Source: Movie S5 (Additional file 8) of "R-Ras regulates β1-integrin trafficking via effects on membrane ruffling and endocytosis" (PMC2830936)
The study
The authors express GFP-tagged forms of the small GTPase R-Ras in cultured Cos-7 cells and ask how R-Ras relates to the cell-surface adhesion receptor β1-integrin, at the plasma membrane and inside the cell.

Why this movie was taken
To follow both proteins over time in one living cell expressing wild-type GFP-R-Ras. Green is GFP-R-Ras; red is Alexa Fluor 555-labelled antibody against β1-integrin, applied to the live cell for 30 min and washed out before imaging; yellow is overlap. Single panel, a cropped region of one cell. Epifluorescence, deconvolved (no-neighbors), one image per minute for 40 min. No clock or scale bar is visible in the frames supplied. The paper describes large ring-shaped green structures as large vesicles or endosomal compartments.

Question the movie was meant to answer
Where are the R-Ras and β1-integrin signals in this region, and how do they move relative to each other and to the large vesicles over time?

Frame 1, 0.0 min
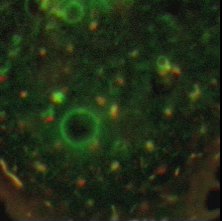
Two membrane proteins are being followed through a Cos-7 cell. R-Ras is a small GTPase anchored to membranes by its lipidated tail, and in other cells it promotes integrin-dependent adhesion. β1-integrin grips the matrix at the surface, and is known from other work to be continually endocytosed, then recycled or degraded. The antibody reached only surface integrin and was then washed out, so labelled integrin deep inside the cell must have been internalised, while new, unlabelled integrin stays invisible. The movie asks whether R-Ras shares the membranes that integrin travels through.

At the start, R-Ras lines the limiting membrane of a large vesicle whose lumen is dark, and of smaller vesicles nearby. The large vesicle's rim carries little integrin label, apart from a few puncta beside it. Integrin is concentrated instead in scattered puncta, probably endosomes, many of which also carry R-Ras; one small R-Ras-lined vesicle has double-labelled puncta against it. The two signals are often slightly offset within a punctum, which could mean adjoining membrane domains, or movement or misregistration between channels. Near the cell margin both proteins occupy thin streaks, possibly adhesions or membrane folds. One frame cannot tell docking from chance proximity.

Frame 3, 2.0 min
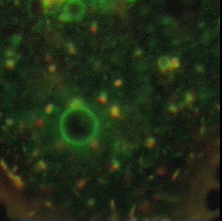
An R-Ras-rich endosome carrying some integrin travels to the large vesicle and comes to lie against its rim. It starts well clear of the rim, is almost touching after one minute, and by two minutes forms a cap on it. Motor-driven transport, on microtubules or actin, is a likely cause, though at one image per minute a short drift is possible. The cap looks blurred, so it may sit partly above or below the vesicle. The vesicle keeps its size and its rim gains no obvious integrin, so this shows apposition, not fusion.

The small R-Ras-lined vesicle keeps its double-labelled neighbours through all three time points while they rearrange, which favours tethering over chance proximity. Many puncta and streaks toward the cell margin barely move, so mobility differs among these compartments. In many puncta integrin is displaced from R-Ras in much the same direction, even in nearly stationary ones, so channel misregistration now seems likelier than separate membrane domains.

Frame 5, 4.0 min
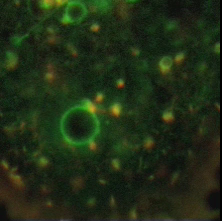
The large vesicle holds its endosomal contact, and the contact site shifts around its rim. The R-Ras-rich cap gives way by 3 min to a bright double-labelled punctum on the rim, and by 4 min R-Ras and integrin sit further round toward a neighbouring endosome. This could be the same endosome sliding or a second arriving; one-minute sampling cannot decide. A faint strand spans the gap to that neighbour at 3 and 4 min, perhaps a membrane tubule or a blurred moving carrier. The rest of the rim gains no obvious integrin, so delivery by fusion remains unsupported.

Near the upper vesicle, a thin R-Ras-lined process with little integrin becomes clear, ending in an R-Ras-rich swelling. It is probably a membrane tubule, suggesting R-Ras also occupies membranes carrying little labelled integrin.

The small vesicle keeps one double-labelled partner while another separates, so my tethering interpretation holds for only some of its neighbours.

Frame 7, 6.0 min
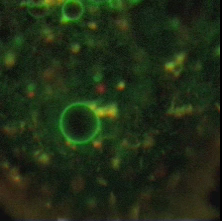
Double-labelled endosomes are gathering at the large vesicle. The neighbour that was joined only by a faint strand closes the gap, and by 6 min R-Ras and integrin form a continuous chain from it to the rim. This could be clustering or fusion among endosomes. The rest of the rim still gains no obvious integrin, so nothing shows cargo mixing into the large vesicle.

To the side, a compact endosome spreads over two minutes into a row or tubule carrying both proteins. Recycling endosomes tubulate this way in other cells, but several small carriers in line would look similar. The small vesicle's partner moves around it while the one that had separated closes in again, so these contacts are reversible; its ring also looks smaller, through membrane loss or a focus shift.

Above the large vesicle, R-Ras and integrin now appear as two well-separated spots, probably one endosome moving between the channel exposures, though sorting is possible. The R-Ras-lined process has faded from view, fitting a transient tubule.

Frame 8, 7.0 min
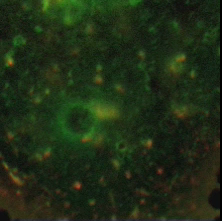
The large vesicle has probably not shrunk or lost its R-Ras: the focal plane has shifted, so its rim spreads into a haze around a smaller-looking lumen, while the upper vesicle blurs with it. Integrin puncta and a double-labelled streak near the cell margin sharpen, so the focus may now lie closer to the substrate.

Despite the blur, the R-Ras and integrin chain remains against the same side of the large vesicle, so that contact persists, but fusion cannot be judged. A sharp integrin-rich punctum at the lower rim could have moved there or simply come into focus. Nearby, a tiny R-Ras-lined ring with little integrin becomes visible, so such vesicles span a range of sizes, though it may have been there unseen.

Above the large vesicle, R-Ras and integrin again lie close together in one punctum. If this is the same endosome, that favours movement between exposures over sorting.

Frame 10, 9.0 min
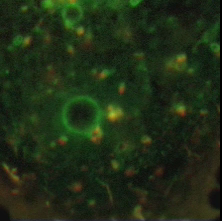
The large vesicle is moving inward, away from the cell margin, by about a quarter of its diameter since 6 min, while marginal landmarks stay put. Its rim is sharp again by 8 min and close to its earlier width, which supports a focus shift rather than shrinkage at 7 min. Its contacts are turning over. The double-labelled chain still abuts the rim as a short bar at 8 min, but by 9 min it is a compact, bright cluster with a narrow gap from the rim, roughly where the outer neighbour already lay, so that contact was probably reversible. Two double-labelled puncta touch or nearly touch the upper rim at 8 min and have left by 9 min.

At the lower rim, R-Ras and integrin grow from a punctum into a small cluster, perhaps endosomes docking or one vesicle with a visible lumen. Another double-labelled endosome moves toward the vesicle's underside in both intervals, consistent with directed transport. The rest of the rim still gains no obvious integrin, favouring repeated contact over full fusion, although brief, small exchanges could go unseen.

A small R-Ras-lined vesicle lies where the R-Ras-lined process ended in a swelling, and a thin strand reaches from it again at 8 min, so the process may be its tubule. An integrin-bearing partner sits below it, then alongside it, another mobile contact.

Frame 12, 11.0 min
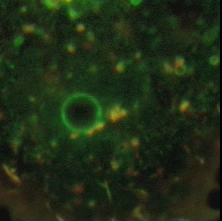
Integrin-carrying endosomes are now lining up along the underside of the large vesicle. The endosome approaching from below has probably reached the rim by 10 min, where a double-labelled pair appears. The neighbouring cluster flattens into a beaded bar against the membrane by 11 min, as one punctum lies slightly apart. This favours several docked endosomes over a single vesicle, though a flattening vesicle remains possible. Integrin stays in these beads while R-Ras lines the whole rim, so mixing by fusion is still unsupported. The bright cluster alongside changes shape but keeps its gap.

Above, a double-labelled endosome is linked at 10 min to another punctum by a thin, R-Ras-rich strand, which is faint by 11 min. This is probably a transient tubule with little integrin. The upper vesicle's ring disappears while the large vesicle stays sharp, so it probably moved out of plane or collapsed locally. The small vesicle nearby loses its integrin-bearing partner, another reversible contact.

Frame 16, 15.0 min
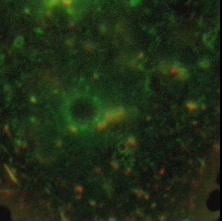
Integrin-carrying endosomes stay at the underside of the large vesicle. The separate punctum has been there for about five minutes and the neighbouring cluster for about seven, so these contacts outlast the earlier ones. The beaded bar compacts into a double-labelled cluster by 12 to 13 min while the separate punctum holds its place, and the rim still gains no obvious integrin. The bright cluster alongside elongates and by 15 min appears continuous with the docked endosomes, though blur could close a small gap.

Farther out, a second small R-Ras-lined vesicle, clear of any neighbour at 12 to 13 min, carries a moderate integrin signal, unlike the large vesicle's rim, so some small vesicles share both proteins. The first small vesicle's ring looks larger at these times, weakening membrane loss as the reason it shrank.

From 14 min the focus again seems to shift toward the substrate: the vesicle's rim hazes while its docked puncta stay comparatively distinct, so they probably sit below its equator. Small R-Ras-lined rings come into view, including a group beside an integrin punctum, so I cannot say they are new. One thin streak near the margin fades from 13 min while another persists, perhaps local disassembly or loss of focus.

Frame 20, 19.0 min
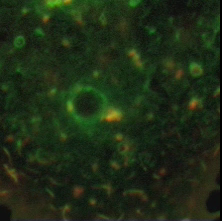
A double-labelled endosome travels along the large vesicle's membrane without leaving it. It moves from the underside at 15 min to the flank by 18 min, about 50 degrees around the rim, then pauses and lies flattened along it. The endosome moves much farther than the vesicle's own small inward shift, so a motor or mobile tether along the surface, or rotation of the vesicle carrying it, would fit. The bright cluster on the opposite side stays almost fixed in the cell, so it may not be firmly attached and cannot rule out rotation. That cluster compacts from a beaded chain into a dense wedge with a tip at the rim. The rest of the rim still gains no obvious integrin.

Farther out, two small R-Ras-lined vesicles, both with some integrin signal, lie side by side at 17 to 18 min, and by 19 min one brighter ring surrounds an integrin signal. This may be fusion, but overlap in depth, or one leaving focus, could look the same. A nearby endosome becomes a beaded, double-labelled row, another possible tubule.

Curved streaks sharpen near the margin as the large vesicle's rim also sharpens, so my explanation of a simple focus shift toward the substrate is incomplete; the vesicle itself may move vertically.

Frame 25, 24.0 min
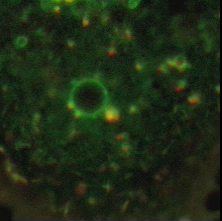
A smaller R-Ras-lined vesicle becomes part of a cluster of integrin-carrying membranes. It shows an open ring at 20 to 21 min and shifts toward the large vesicle, and by 22 min a double-labelled extension reaches from it to where a diffuse endosome had been. Both proteins then trace much of its outline, unlike the large vesicle's rim, and by 24 min it is irregular and beaded. This could be fusion sharing membrane cargo, or endosomes crowding around it. A neighbouring integrin-rich endosome moves away, so not every contact leads to joining.

The beaded row I called a possible tubule separates into puncta at 20 min that then draw closer and part again, so it was more likely a group of endosomes.

The large vesicle moves inward by about a fifth of its diameter and slides past its wedge-shaped cluster, which stays fixed in the cell, now compact and rounded, and touches progressively lower on the rim. The flank endosome stays until 23 min, and by 24 min two puncta lie lower on that flank, so they seem to travel with the vesicle. The rim sharpens without obvious integrin gain while curved marginal streaks fade, so focus has probably moved away from the substrate.

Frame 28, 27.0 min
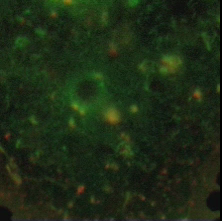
The smaller R-Ras-lined vesicle stays with its integrin-carrying partners as they tighten into one compact assembly. By 25 min the straggling beads have drawn in around a clear ring with a dense double-labelled lobe, and both persist at 26 min. The ring's survival beside a distinct lobe suggests endosomes crowding or docking around it more than full fusion, though shared membrane remains possible. At 27 min the group blurs into a rounded mass.

The large vesicle steps inward between 26 and 27 min by about a sixth of its diameter. Its bright cluster stays where it was, so a gap opens between them. Two double-labelled puncta remain on the lower flank. A third endosome climbs toward them and nearly touches at 26 min; at 27 min it has barely moved, but the gap is wider, so it is being left behind more than retreating. Neither contact shows visible fusion.

By 27 min the large rim hazes around a smaller lumen while integrin puncta near the margin sharpen, so focus has probably shifted toward the substrate again. The flank puncta stay distinct, supporting a position below the equator. One of two neighbouring endosomes near the assembly is lost from view, through merging or leaving focus.

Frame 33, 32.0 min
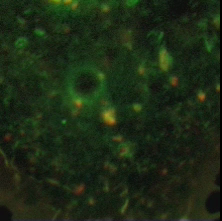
The compact endosomal assembly releases an integrin-rich carrier and changes shape. Integrin concentrates at its edge at 28 min, pulls outward at 29 min, and is a separate punctum by 30 min that moves farther off. This looks like fission sorting integrin away from R-Ras-rich membrane, but a docked endosome undocking would look the same, perhaps the neighbour lost from view at 27 min. The carrier keeps some R-Ras, and the remaining membrane still carries both proteins and narrows from a rounded mass to a spindle by 31 min. Its ring does not reappear, weakening my case for a vesicle persisting intact among docked endosomes. R-Ras-rich, integrin-poor processes become visible beyond its far end, probably tubules; at 30 min one nearly meets it.

The large vesicle moves inward again by 28 min, then almost stops. Its former bright cluster now lies clearly apart, so that contact is lost. On its underside the two puncta have moved in with it; they spread apart at 28 to 29 min, and only one is distinct from 30 min, through merging, departure or defocus. The third endosome, left behind, fades as a fainter signal appears just below the remaining punctum, perhaps a renewed approach. The rim, clearer by 31 min, still gains no obvious integrin beyond its attached puncta, again favouring contact over full fusion.

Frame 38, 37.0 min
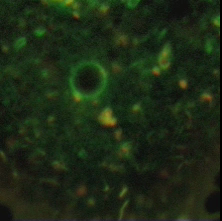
The spindle-shaped assembly still contains a membrane-bounded lumen, or has formed a new one. R-Ras and integrin outline a small opening at its lower end at 34 min, it becomes two-lobed by 35 min, and a ring is visible again at 37 min. My loss-of-ring argument at 32 min was therefore too strong: the vesicle may have turned or left focus. A double-labelled endosome approaches slowly, then meets this end at 37 min, while the released integrin-rich carrier stays away. The assembly is thus still open to new contacts, though fusion is not shown.

The large vesicle stays nearly still until 36 min. The faint signal below its attached punctum closes on it at 33 min, and by 34 to 35 min the two form a short row on the sharpening rim, so the renewed approach probably ended in contact. They separate along the rim by 36 min, and one lies just off it on the opposite side of the underside at 37 min, perhaps another reversible contact. An R-Ras-rich patch with some integrin on the opposite flank flattens and fades into the rim by 37 min. This could be local merging, but defocus is possible, and integrin does not visibly spread around the membrane.

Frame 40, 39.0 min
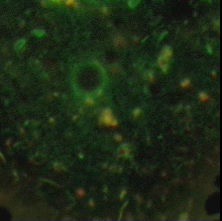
The spindle-shaped assembly probably makes another reversible contact. The endosome that met its lower end is continuous with it at 38 min, but by 39 min an integrin-bearing punctum lies clear of it on the same side. Fusion followed by the arrival of a different endosome would look similar. The assembly is now two-lobed, with R-Ras around integrin-rich interiors, suggesting clustered compartments rather than one vesicle.

Under the large vesicle, the double-labelled punctum holds its place until 38 min; by 39 min one lies at the bottom. A fainter one, probably the punctum that lay just off the rim at 37 min, is close to the opposite lower flank at 38 min and on the rim at 39 min, so that contact was probably renewed. The rim hazes as a marginal streak sharpens, fitting another focus shift.

Over the whole movie, the large vesicle moves inward by about 1.4 of its diameters, in steps, leaving its bright neighbouring cluster behind. R-Ras and integrin share mobile endosomes that repeatedly touch this vesicle, whose rim never visibly fills with integrin. Among smaller R-Ras-lined vesicles some are integrin-poor and others carry it, so the overlap is partial. Whether brief contacts exchange cargo remains unresolved.

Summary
R-Ras and internalised β1-integrin share a population of mobile endosomes, while R-Ras also lines vesicles carrying little labelled integrin. At 0 min R-Ras outlines a large vesicle, and integrin lies mainly in scattered, mostly double-labelled puncta. Endosomes meet the large vesicle by 2 min and form a chain against it at 6 min. Others stay at its underside from about 8 to 15 min, and one moves round to its flank by 18 min.

The large vesicle itself moves away from the cell margin, by about 1.4 of its diameters in 39 min, while landmarks at the margin stay put. It advances unevenly, by about a quarter of a diameter from 6 to 9 min and again from 26 to 28 min, and nearly stops from 28 to 36 min. Some endosomes apparently travel with it, but the bright neighbouring cluster stays fixed in the cell and is clearly left behind by 28 min.

A smaller R-Ras-lined vesicle gathers integrin-carrying membranes from 22 to 27 min. The assembly appears to release an integrin-rich carrier at 29 to 30 min, and ends two-lobed. Tethering and motor transport are probable causes, not demonstrated.

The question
The movie answers this partly. It clearly shows partial overlap: away from the margin, roughly nine in ten integrin puncta coincide with R-Ras, against about a third expected by chance, and many move with it. Near the margin the match is looser when focus is near the substrate (15, 27 and 30 min). Integrin on the large vesicle's rim never rises measurably above its surroundings, away from attached puncta. Some small rings and processes are also integrin-poor, but other small R-Ras vesicles carry moderate integrin (12 to 13 and 19 min). Both proteins also occupy thin streaks near the margin, notably at 0 and 15 min. Double-labelled endosomes repeatedly contact the large vesicle (6, 15, 27 and 39 min), without visible integrin spreading around its rim.

Full fusion is therefore unsupported, but brief exchange or rapid removal of integrin could be missed. Channel offset, focus shifts and one-minute sampling limit the answer, and newly made integrin is unlabelled. The movie cannot show that R-Ras drives integrin traffic.

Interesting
1. The large vesicle migrates inward, keeping some endosomal contacts and leaving others; in the full-cell view it heads toward the bright, R-Ras-rich central region. This could reflect motor transport with selective tethering. In the study's cell expressing the 41A form of R-Ras, movement of R-Ras vesicles stops after BDM, which makes actin and myosin candidates, though the drug is not specific. I am confident of the movement, but not of its cause or of each endosome's identity. Fast 3D imaging with labelled microtubules and actin, then nocodazole, dynein inhibition or an actin inhibitor, would test it.

2. Integrin appears inside small R-Ras outlines, between the large vesicle and the margin at 39 min and in the two-lobed assembly. It could be sorted into the lumen for degradation. Confidence is low, because offset or stacked endosomes look similar. Correlative electron microscopy with ESCRT and LAMP1 markers would distinguish these.

3. R-Ras extends into integrin-poor processes, while an integrin-rich carrier leaves the assembly around 30 min. The two proteins may be sorted into different exits. Confidence is moderate for integrin-poor R-Ras membranes and low for active sorting, because the carrier still holds some R-Ras and may be a docked endosome leaving. Simultaneous two-channel imaging with Rab4, Rab11 and retromer markers, plus retromer depletion, would test it.

